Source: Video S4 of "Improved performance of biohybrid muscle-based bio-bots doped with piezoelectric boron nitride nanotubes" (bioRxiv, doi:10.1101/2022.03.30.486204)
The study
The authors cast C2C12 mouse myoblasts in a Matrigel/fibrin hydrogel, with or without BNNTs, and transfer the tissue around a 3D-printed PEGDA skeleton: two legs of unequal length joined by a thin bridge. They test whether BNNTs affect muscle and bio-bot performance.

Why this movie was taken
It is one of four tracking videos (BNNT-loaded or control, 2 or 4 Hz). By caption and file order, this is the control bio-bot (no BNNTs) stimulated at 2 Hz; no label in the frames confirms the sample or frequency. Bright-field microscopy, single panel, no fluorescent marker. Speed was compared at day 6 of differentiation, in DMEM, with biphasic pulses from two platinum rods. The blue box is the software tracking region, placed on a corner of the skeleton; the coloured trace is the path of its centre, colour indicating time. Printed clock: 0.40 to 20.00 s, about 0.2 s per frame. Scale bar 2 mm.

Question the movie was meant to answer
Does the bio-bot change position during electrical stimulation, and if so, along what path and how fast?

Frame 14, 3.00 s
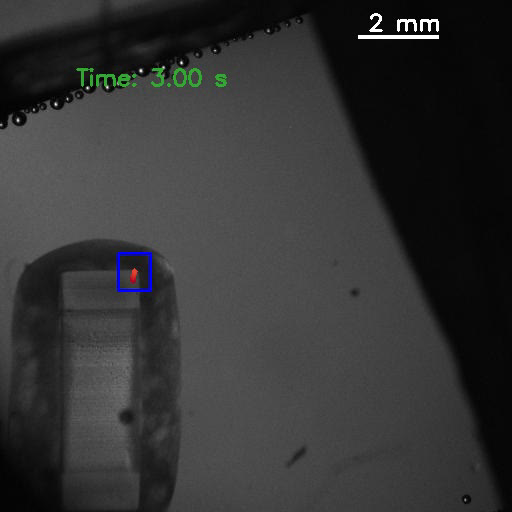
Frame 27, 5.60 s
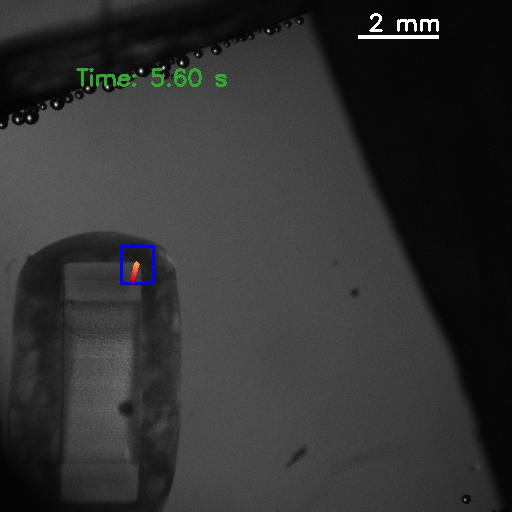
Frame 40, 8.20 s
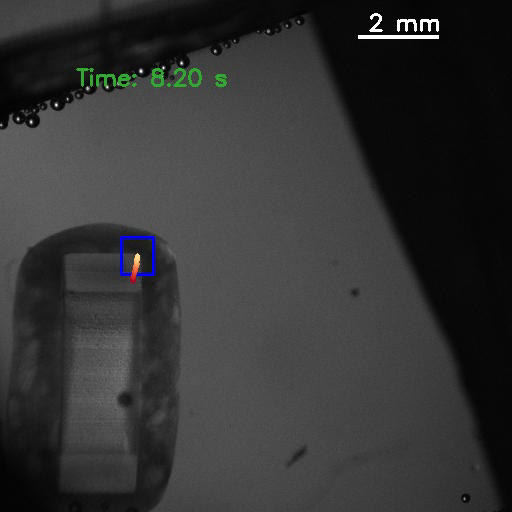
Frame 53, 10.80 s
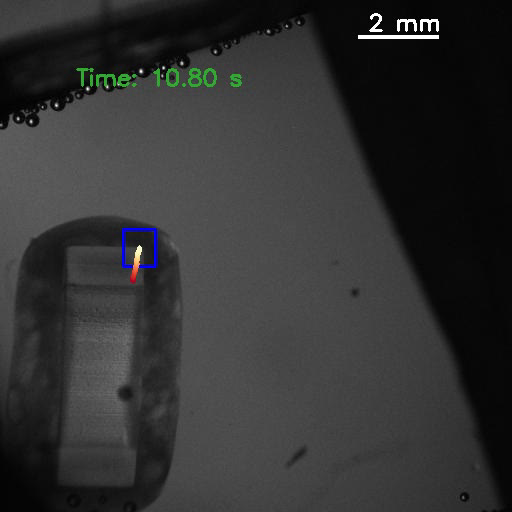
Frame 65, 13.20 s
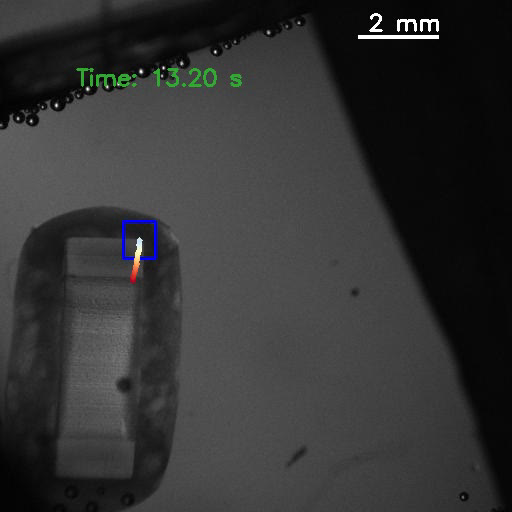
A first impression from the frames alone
The muscle cap itself may be the anchor: the skeleton jumps toward a cap that stays nearly still in the dish. The notes report that in each full twitch the cap is drawn 50-60 µm toward the leading block while the skeleton lurches forward 50-60 µm. If the cap figure is relative to the block, these nearly cancel and the cap hardly moves relative to the dish while the PEGDA frame is pulled up to it. In the sheets the cap's outer edge changes little at the 0.80 s twitch compared with 0.40 s, although the resolution is marginal. This would suit soft tissue touching the floor and gripping ahead of the leg, with the cap then sliding forward during recoil. Parallax from a pitching body, with cap and block at different heights, could look the same.

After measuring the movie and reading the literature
Front tissue holds still while one bio-bot jumps
In one muscle-powered walker the front rim of muscle stays almost still in the dish at each twitch while the frame and everything behind jump forward, and the rim catches up as the muscle relaxes; the only other walker that could be tested did the opposite.

First, what could not be tested: no movie shows this bot from the side, no foot is visible in S4, and no cap was trimmed. Which part grips the floor is therefore unknown, and the claims below cover one control bot and one contrasting bot.

The observation holds in that one bot. Folding 99 frames (about 37 twitches) at the 2 Hz rhythm, against a dish that drifts 0.00 px, the front rim of the muscle moves about 7 um forward in contraction (left shoulder -2, right shoulder +11), while the leading block moves 43 um, the bridge 54 and the tail block 58. In recoil the rim advances 21-39 um and the block slips back 5-7 um. Without folding, 10 of 10 frame pairs show it: block 37-49 um, cap centre 2-9 um. The cap is not perfectly still. It dips 2-10 um backward early in the twitch, its step rises with the block's (r = 0.68), and both creep 10-12 um between twitches. The reader's 50-60 um is too large; closing is about 33-36 um.

The proposed cause is not supported. Side and tail tissue jump with the frame, so the whole body shortens toward its front end. The paper's side view shows the muscle ring above the soles, though on another specimen lying on its side. In S2, the only other testable movie, the leading rim is dragged 26-48 um backward, and the advance comes in recoil. That is 0 of 1 repeats. The rim closes on its block by about 23-40 um there, much as in S4, so rim shortening is shared and rim stillness is not.

My best guess, about 55%, is ordinary friction crawling in which the front end of this bot holds while it shortens and slides while it relaxes. It is an inference. A held foot would require the leading leg to pitch or bend, since the block itself moves 43 um. Unequal motion within that leg (+43 and +31, bridge +51) points that way, but neighbouring windows scatter. Pitch seen from above could cause much of the cap-block difference (about 20%). A bulging outline is not excluded.

The source paper tracks one box and fits a straight line; I found no plot of cap motion, though I read its text by keyword and did not view the supplementary figures as images. The founding walker papers were not available and may already describe the gait. What is left as new is a phase-resolved, bot-specific case of a known crawling gait. A by-product: Fig. 4C's 4 Hz control speed matches S4, captioned 2 Hz.

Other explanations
1. Cap tissue grips the floor (the reader's claim), about 10%. For: rim within about -2 to +11 um in S4, small spread over 10 pairs. Against: Fig. 1B side view shows tissue above the soles (another specimen, lying on its side); in S2 the leading cap moves 26-48 um backward, the reader's other refuter; cap and block steps correlate positively.
2. Mainly parallax/pitch, about 20%. For: leg features move unequally, front top edge +43, rear line +31, bridge next to it +51. Weak because neighbouring windows scatter between +29 and +39 without a smooth trend and several match only at 0.86-0.88. Against as a full account: the block swings back only 5-7 um while the cap advances 25-39 um in recoil.
3. Contraction bulge of the outline hides backward motion, about 5%. The left shoulder spot moves like the edge (-1.8), but it too lies on the outline, so this is not excluded.
4. Another or mixed cause, about 10%.
5. Drift, tracking or aliasing artefact: not supported by the static dish edge, synthetic shifts and raw pairs.

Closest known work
Nearest paper opened: the source preprint (10.1101/2022.03.30.486204), which explains walking by unequal leg friction, citing Cvetkovic 2014 and Pagan-Diaz 2018. Same: device and friction crawling. Left as new: only the phase-resolved cap-versus-block motion in one control bot and its contrast with one BNNT bot.
PMC5476614 (opened, keyword passages): related muscle bio-bots, no cap or foot kinematics found. PMC6444989 (opened, keyword passages): muscle rings on skeletons tethered to glass, no walking.
PMC4104884 (Cvetkovic 2014) and PMC4822586 (Raman 2016): tried, not available; they may already describe which end holds in each phase.
PMC9243582 and PMC11430112 (search abstracts only, not opened): inchworm-type gaits from front/rear friction differences in non-living robots. Seven searches found no muscle cap acting as anchor, which is weak evidence because the key papers are closed.

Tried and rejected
Small dish speck as drift control: lost by the first tracker; a second speck and the floor line patch also tracked poorly, so drift rests on the dish-edge region and one weak speck (SD 0.11 px). Faint arc left of the cap as a foot: a fixed dish mark. S4 being really 4 Hz: would need most advance at rest (inference). Sideways motion: the block corner track shows +20 um and the bridge bubble 0; this disagreement is unresolved and no sideways claim is made. S1: spurious frequency (0.4895), failed cap tracks. S2 'bridge' and 'sidetop' tracks failed, not used. Two tail bubbles with minimum correlation 0.67 and 0.25 carry no weight. S2 was not tested in raw frame pairs.

